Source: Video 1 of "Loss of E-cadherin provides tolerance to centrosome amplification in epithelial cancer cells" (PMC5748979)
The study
The authors induce extra centrosomes in several cultured cell lines, follow how the cells go through mitosis with them, and test what affects how the extra centrosomes are arranged and how the cells divide.

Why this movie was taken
It is part of the first description of how non-transformed cells divide with extra centrosomes. It films a binucleated (tetraploid) MCF10A cell, a human mammary epithelial line. Such cells are made with dihydrocytochalasin B (DCB), an actin-depolymerising drug that makes cytokinesis fail; for centrin1-GFP imaging the methods give 4 µM for 20 h, then 24 h washout. DCB-treated cells are expected to have four centrosomes in mitosis. Green is centrin1-GFP (centrioles, marking the centrosomes); red is H2B-RFP (chromatin). Single panel; neighbouring cells are partly in view. No clock or scale bar is visible in the supplied frames. The methods describe centrin1-GFP imaging as 35 z-slices every 40 s, but it is not certain this applies to this movie.

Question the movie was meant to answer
How are the centrosomes and chromosomes arranged over time as this cell goes through mitosis, and how does it divide?

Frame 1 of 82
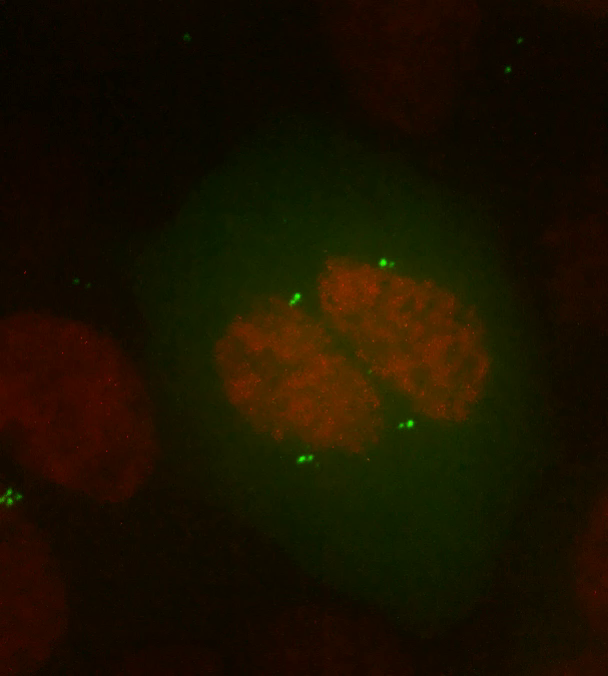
This mammary epithelial cell carries twice the usual set of division machinery because an earlier cytokinesis failed, most likely through the DCB treatment, leaving two nuclei in one cytoplasm. Normally a cell enters mitosis with two centrosomes, each a pair of centrioles that recruits pericentriolar material and nucleates microtubules. Motors push the two apart to make a bipolar spindle, and the chromosomes align and split between two daughters. With four centrosomes, the cell could build a multipolar spindle and scatter its chromosomes, or gather the extras into two poles. The movie probes which path a non-transformed cell takes.

The cell has already duplicated its centrosomes: centrin1-GFP marks four separate sites, each resolved as a doublet, so eight centrioles in all. In most doublets one dot is brighter, perhaps because the older centriole holds more centrin. The centrosomes sit close to the nuclear surfaces, two at one end of the paired nuclei and two at the other, so they have dispersed before any spindle exists. H2B shows mottled, partly clumped chromatin inside two nuclei with distinct borders. The nuclear envelopes are therefore probably intact, and the cell is in late G2 or early prophase. The broad cytoplasm suggests it has not fully rounded up.

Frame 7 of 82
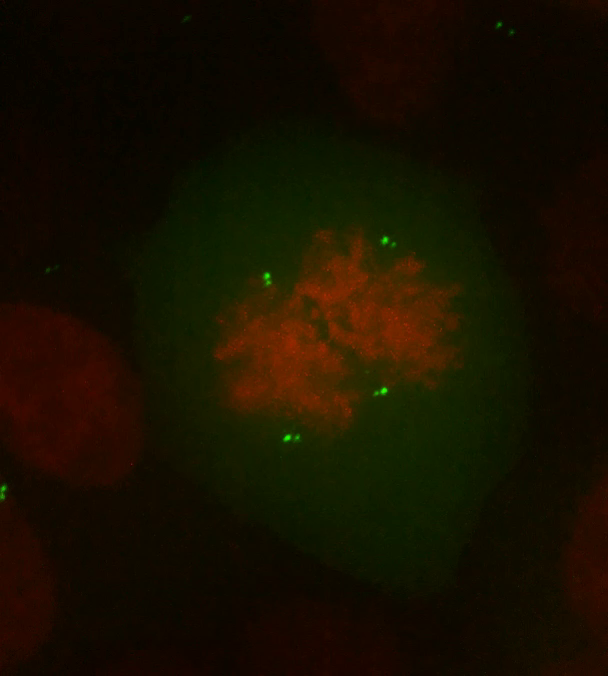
Both nuclei have entered prometaphase together, and their chromosomes are now gathering into one shared mass. The chromatin borders, still fairly smooth at first, turn ragged about midway through the interval. Chromosome arms then project outward and into the gap between the nuclei, which has partly closed by now. This probably reflects nuclear envelope breakdown, though no envelope marker is present. The near-synchrony fits a common cytoplasm in which Cdk1–cyclin B activity rises for both nuclei at once. It also makes prophase the better reading of the starting stage.

With the envelope gone, microtubules from all four centrosomes can probably reach every chromosome, and their capture and pulling by motors could draw the two sets together. Centrin1-GFP still marks four separate doublets surrounding the chromatin. One neighbouring pair has moved somewhat farther apart while the opposite pair has kept about the same spacing, so the centrosomes have not clustered, and the early spindle is probably multipolar.

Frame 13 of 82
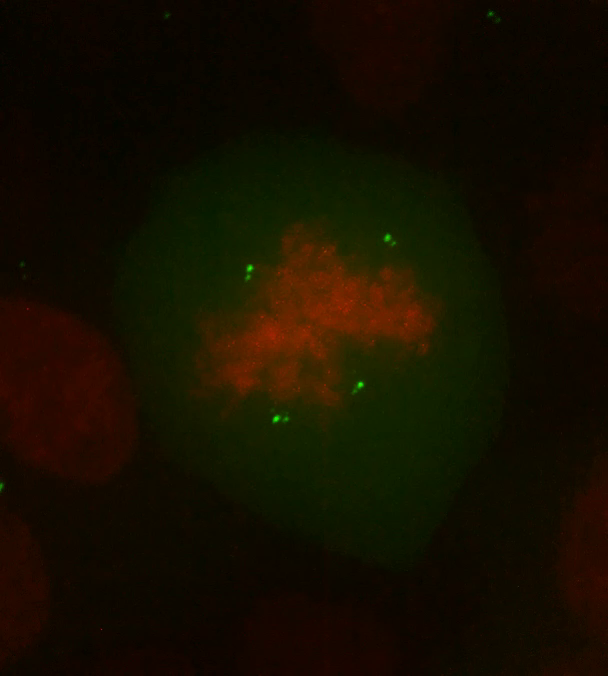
The chromosomes of the two former nuclei are congressing into a single metaphase-like array, and its branched shape suggests that more than two poles are shaping it. The remaining gap between the two sets closes gradually, and H2B now marks a compact, irregular band running between the two pairs of centrosomes. One lobe projects between the centrosomes of each pair, and chromatin has withdrawn from around the centrosome on the concave side. This fits chromosomes settling between several neighbouring poles, where kinetochore pulling and polar ejection forces balance. Microtubules are unlabelled, so the spindle's shape is inferred.

All four centrosomes remain separate doublets, but their spacing is becoming uneven. The pair on one side of the band spreads modestly, while the opposite pair draws somewhat closer. The approach could be early clustering, perhaps by minus-end-directed motors such as HSET or dynein, or simply adjustment of a multipolar spindle. Sister chromatids show no sign of anaphase separation.

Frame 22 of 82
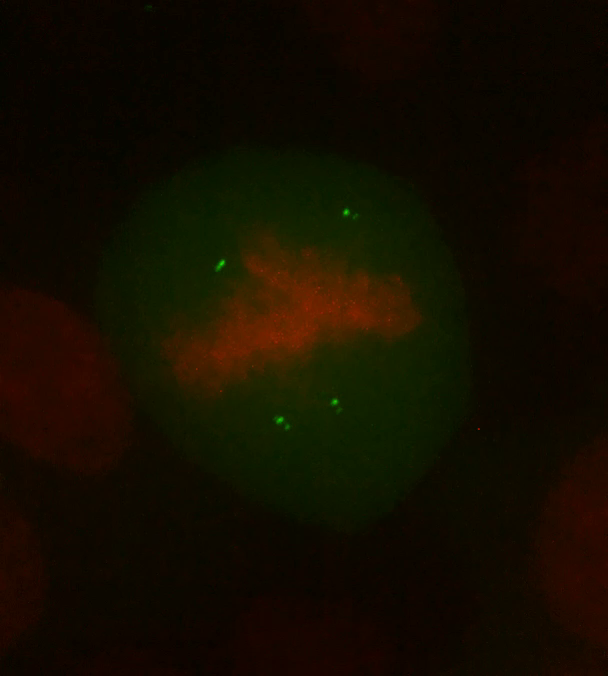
The spindle is becoming asymmetric: one pair of centrosomes is clustering toward a common pole while the other pair stays apart, so the cell is probably passing from a four-pole to a three-pole arrangement. The closer pair's spacing shrinks by about a third, slowly at first and then faster once most of the chromatin between them has gone. That lobe appears to have been drawn into the main plate. Chromosomes held between two poles can keep them apart, so their departure may have let minus-end motors such as HSET draw the poles together, though clustering could equally have displaced the chromosomes.

The opposite pair keeps nearly its earlier spacing, and its lobe persists as a narrower branch, giving H2B a Y-like metaphase pattern. Meanwhile the two pairs move farther apart across the plate, consistent with spindle elongation. The cell also draws in its pointed end and rounds up, probably through cortical actomyosin tension. Whether that helps the clustering cannot be told here: cortical forces could bring centrosomes together, but excess RhoA–ROCK activity impairs clustering in tetraploid mouse fibroblasts (PMC3208627). Anaphase has not begun.

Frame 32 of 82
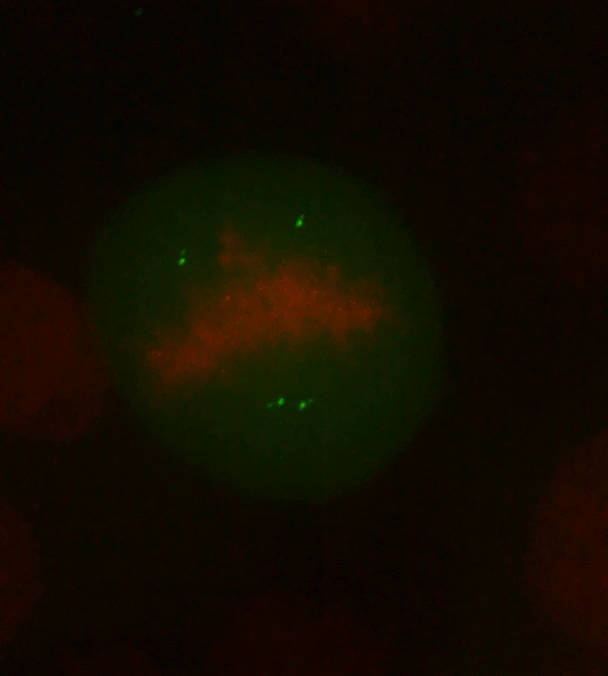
The cell has now brought one pair of centrosomes together into what is probably a single spindle pole, so a three-pole arrangement looks more firmly established. The two centrosomes lose more than half of their spacing, quickly at first, then settle at a short, nearly constant distance. Each centrin1-GFP doublet stays distinct, so they share a pole without their centrioles merging. The doublets also turn until their brighter centrioles face each other. Minus-end motors such as HSET or dynein crosslinking the two asters could explain the approach. The stall could mean that their inward pull is balanced by outward sliding, or that pericentriolar material has met; neither is labelled.

The opposite pair stays several times farther apart, with only a slight late approach. Its chromosome branch persists but thins, leaving a small cluster loosely joined to the plate. Chromosomes are probably moving from the branch into the plate, which could remove an obstacle to clustering there too. The two sides no longer move apart, so the spindle has reached a steady length, and the cell is now almost fully round. Anaphase has not begun.

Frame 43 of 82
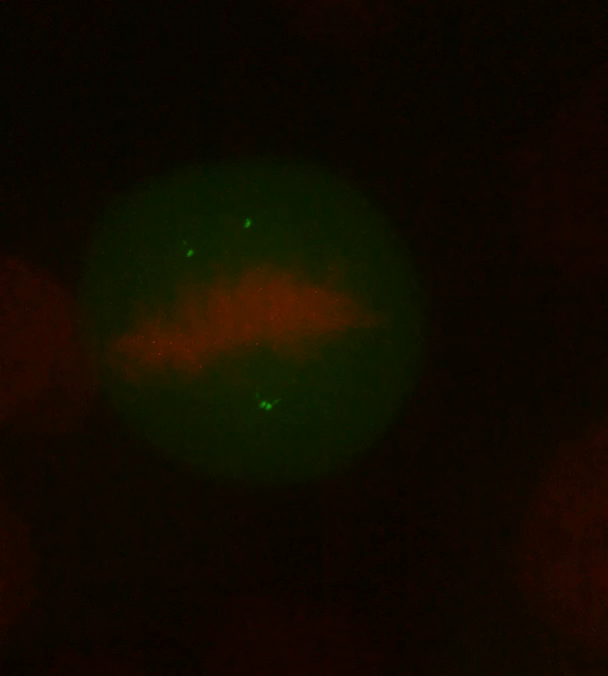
The cell is now clustering its second pair of centrosomes, moving from a three-pole toward a bipolar spindle. That pair nearly halves its spacing, slowly while chromosomes remain between the two poles and faster once the branch has almost gone. H2B now marks one long plate, about a quarter thinner and less branched, though still slightly bowed. This order supports the idea that chromosomes trapped between poles hold them apart, probably through kinetochore fibres and polar ejection forces. As they join the plate, minus-end motors such as HSET or dynein could zip the asters together. Some of the branch's fading could be movement out of focus, but the plate's simpler shape argues for real congression.

The opposite pair also tightens, after its pause, until its brighter centrioles almost touch. Renewed closing favours a temporary balance of forces over a fixed contact limit. The distance across the plate hardly changes, so the poles are focusing without spindle elongation. The sister chromatids have not separated, and while metaphase lasts clustering has time to proceed. Unaligned chromosomes in the branch may have kept the spindle checkpoint active, but nothing here reports it.

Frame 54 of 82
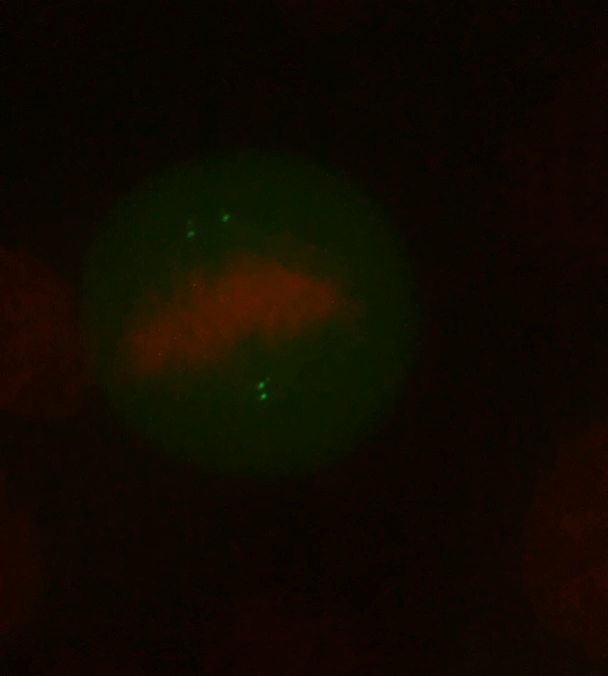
The cell is completing its near-bipolar spindle: the second pair of centrosomes loses about another 40% of its spacing, quickly at first, then slowly, with some further approach at the end. This continues after the chromosome branch between them has gone, as expected if minus-end motors such as HSET or dynein can now draw the asters together with little chromosome resistance. The two centrosomes remain resolvable, so this pole is still broader than the opposite one.

The already clustered pair makes roughly a quarter turn, lining up more nearly along the spindle axis, while its brighter centrioles move slightly apart. The centrosomes can therefore still pivot within their shared pole, probably because crosslinked microtubules hold them flexibly rather than fusing them.

Chromosomes at the plate's ends draw inward, and H2B marks a shorter plate tilted closer to perpendicular to the pole-to-pole axis. Focusing poles would favour such alignment. Pole-to-pole distance stays nearly constant and no sister sets separate, so the cell remains in metaphase.

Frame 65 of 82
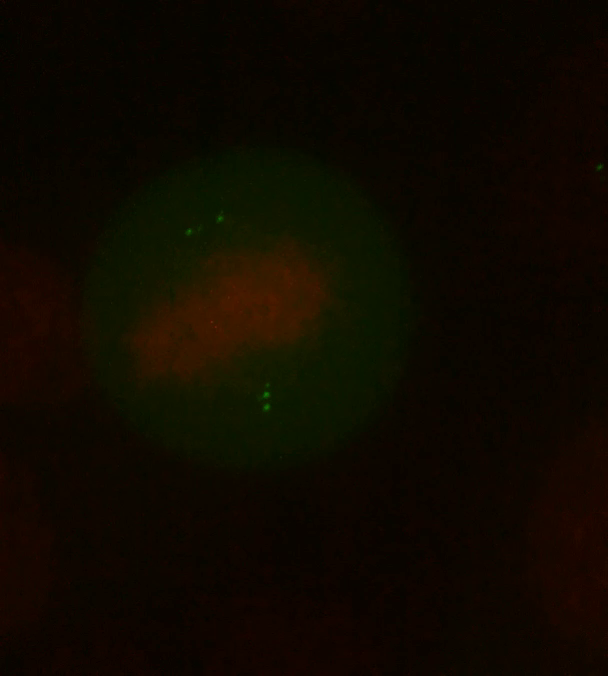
The cell is probably at the metaphase-to-anaphase transition, with all four centrosomes grouped into two poles. The poles keep a nearly steady separation for most of the interval. They then move about a tenth farther apart at the end, just as the plate thickens along the spindle axis and H2B looks more diffuse. This is what early sister separation would look like after checkpoint release lets separase cut cohesin, but no clear gap divides the chromosomes. A tilted or defocused plate could give the same broadening. Beforehand, its projecting end draws inward, making a more compact array.

Clustering has largely levelled off. The broader pole's centrosomes tighten slightly, then relax, and remain separate. The tighter pair opens modestly and closes again, nearly in line with the spindle axis. One doublet at the broader pole also turns until its dimmer centriole points toward its neighbour. Motor forces therefore probably hold each pole together elastically, so complete centrosome contact may be unnecessary for two-way segregation.

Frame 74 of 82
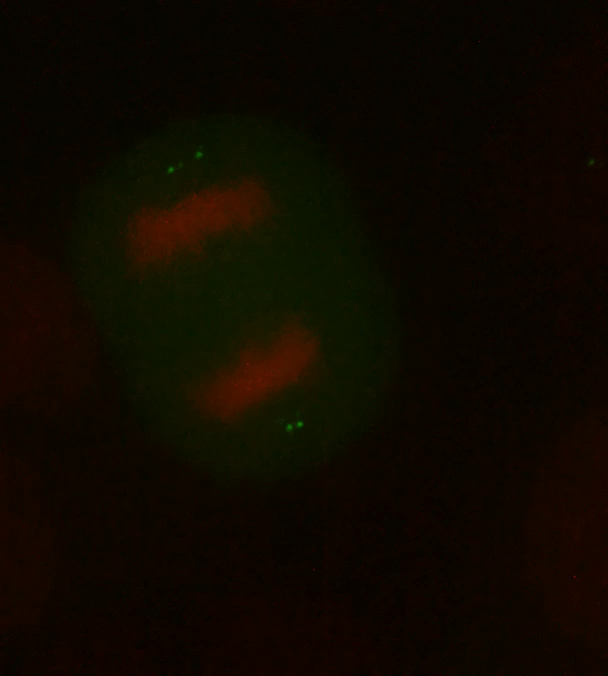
The cell has entered anaphase and is segregating its doubled genome two ways, confirming that the previous thickening was sister separation. The H2B mass splits into two nearly parallel plates within about three frames, probably because separase has cut cohesin. The poles move more than 50% farther apart, fastest at first, while the chromosomes end about a third closer to their poles. Anaphase A and B therefore overlap: kinetochore fibres probably shorten while midzone sliding and cortical dynein lengthen the spindle. H2B sharpens as each set compacts, and ragged H2B trailing from the facing edges draws in, as trailing chromosome arms would. The two sets carry similar total H2B, within about 10%. No separate lagging chromosome is visible, though merotelic errors, frequent after multipolar intermediates in colorectal cancer cells (PMC2719800), could be hidden by blur.

Each set travels with two centrosomes. The broader pair narrows slightly and returns to about its starting spacing, showing that complete contact is not needed for two-way segregation. The tighter pair stays close but turns nearly a quarter turn to lie across the spindle axis, perhaps under changing astral forces. The cell lengthens along that axis, and its flanks flatten, but no clear cleavage furrow has formed.

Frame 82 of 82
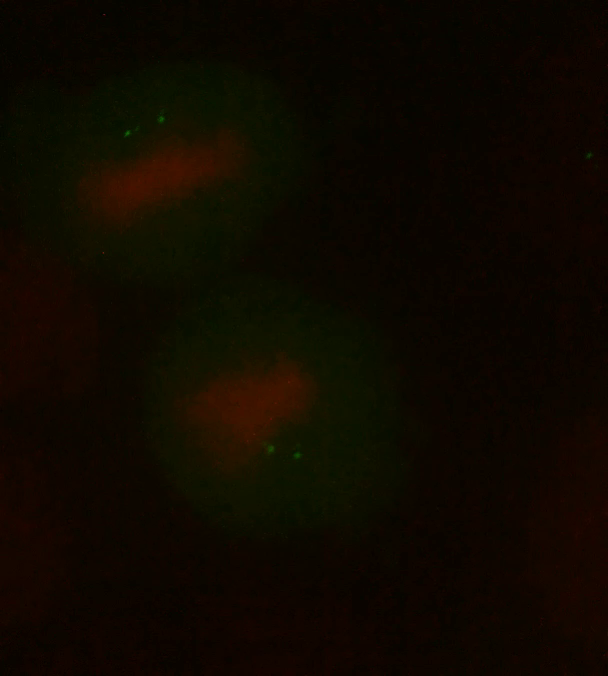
The cell is completing its visible division in two: a cleavage furrow ingresses from both flanks between the chromosome sets, first shallowly and then quickly, leaving two daughters. The spindle midzone probably directs this by activating RhoA and an actomyosin ring, so the earlier cytokinesis failure is not repeated here. As the furrow deepens, both daughters push out blebs and small protrusions from their outer cortex. This fits contraction raising internal pressure that the polar cortex releases, though actomyosin is unlabelled. A thin bridge could remain unseen, and abscission is not shown.

The poles move about a quarter farther apart and the chromosomes edge closer to them, as midzone sliding, cortical pulling and furrowing would produce. Each daughter receives two centrosomes and a chromosome set of similar total H2B, so clustering gave a two-way division without removing the extra centrosomes. Balance of individual chromosomes and tetraploidy cannot be confirmed.

The tighter centrosome pair separates more than twofold, approaching the spacing of the broader pair, which changes little. Clustering is therefore reversible, perhaps because falling Cdk1 activity loosens the pole as astral pulling grows. That daughter's H2B mass becomes broader and more wedge-shaped, probably by tilting or bending around the poles. Nuclear reformation is not evident.

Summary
A cell whose earlier cytokinesis failed enters mitosis with two nuclei and four centrosomes, each a centriole doublet. Centrosomes nucleate microtubules, so the cell must focus four potential poles into two to divide two ways. The labels give only frame numbers; the bracketed times assume a 40 s interval, which a companion MCF10A centrin1-GFP movie (Video 3) shows on its clock.

The nuclei enter prometaphase together (frames 4–5, ~2–3 min), and their chromosomes join a branched array among four separated centrosomes (frame 13, ~8 min). The cell rounds up mainly over frames 8–40, while one centrosome pair clusters to a short spacing by about frames 27–32 (~17–21 min). The other follows as its chromosome branch disappears (frames 32–54, ~21–35 min), and H2B resolves into one plate. Minus-end motors such as HSET or dynein probably drive this, but neither they nor microtubules are labelled. Anaphase begins around frame 65 (~43 min), and two chromosome sets are clear by frame 68 (~45 min). A furrow starts just after frame 74 (~49 min), with blebbing at both outer cortices, and separates two daughters, each with two centrosomes (frame 82, ~54 min).

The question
The movie answers clearly for this cell's centrosome arrangement and visible division, but only partly for chromosome fate. Four dispersed centrosomes (frames 1–13) become two pairs at opposite poles, one pair before the other (frames 22–54). The chromosomes pass from a branched, probably multipolar array (frame 13) to a single plate (frames 43–54), then separate into two sets (frame 68), and the cell cleaves in two (frame 82). Extra centrosomes are therefore clustered and passed on in pairs, not eliminated. The two sets carry similar total H2B, but spindle poles are inferred, abscission is not shown, and blur could hide lagging chromosomes, so accurate segregation is not established. One cell cannot give frequencies: another binucleated cell of the study (Video 2) kept four separated centrosomes around an X-shaped array and split its chromosomes four ways.

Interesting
1. Each final pole combines the two centrosomes that began at the same end of the paired nuclei (frames 1, 82). In Video 2, where one centrosome lay over each nucleus and two beside the cleft, no pairs formed. Starting geometry may choose clustering partners. Sure of the pairing by end; unsure whether each pole takes one centrosome from each nucleus, because one lies nearly midway between the nuclei; unsure of the cause. Test: photolabel centrosomes in many binucleated cells and compare starting position with final partner.

2. Each pair closes faster once chromosomes between its centrosomes withdraw (frames 13–43). Trapped chromosomes may resist clustering, or clustering may expel them. Fairly sure of the order, unsure of causality. Test: image kinetochores and microtubules, laser-cut the fibres holding the branch, or deplete chromokinesins, and measure closure.

3. The tighter pair pivots during mitosis and reopens in late division, while the broader pair hardly changes after metaphase (frames 54–82). Poles may be held by reversible crosslinks that loosen as Cdk1 activity falls. Quite sure of the reopening, though tilt could exaggerate it; mechanism speculative. Test: measure 3D spacing while acutely inhibiting HSET, dynein or Cdk1 after metaphase.

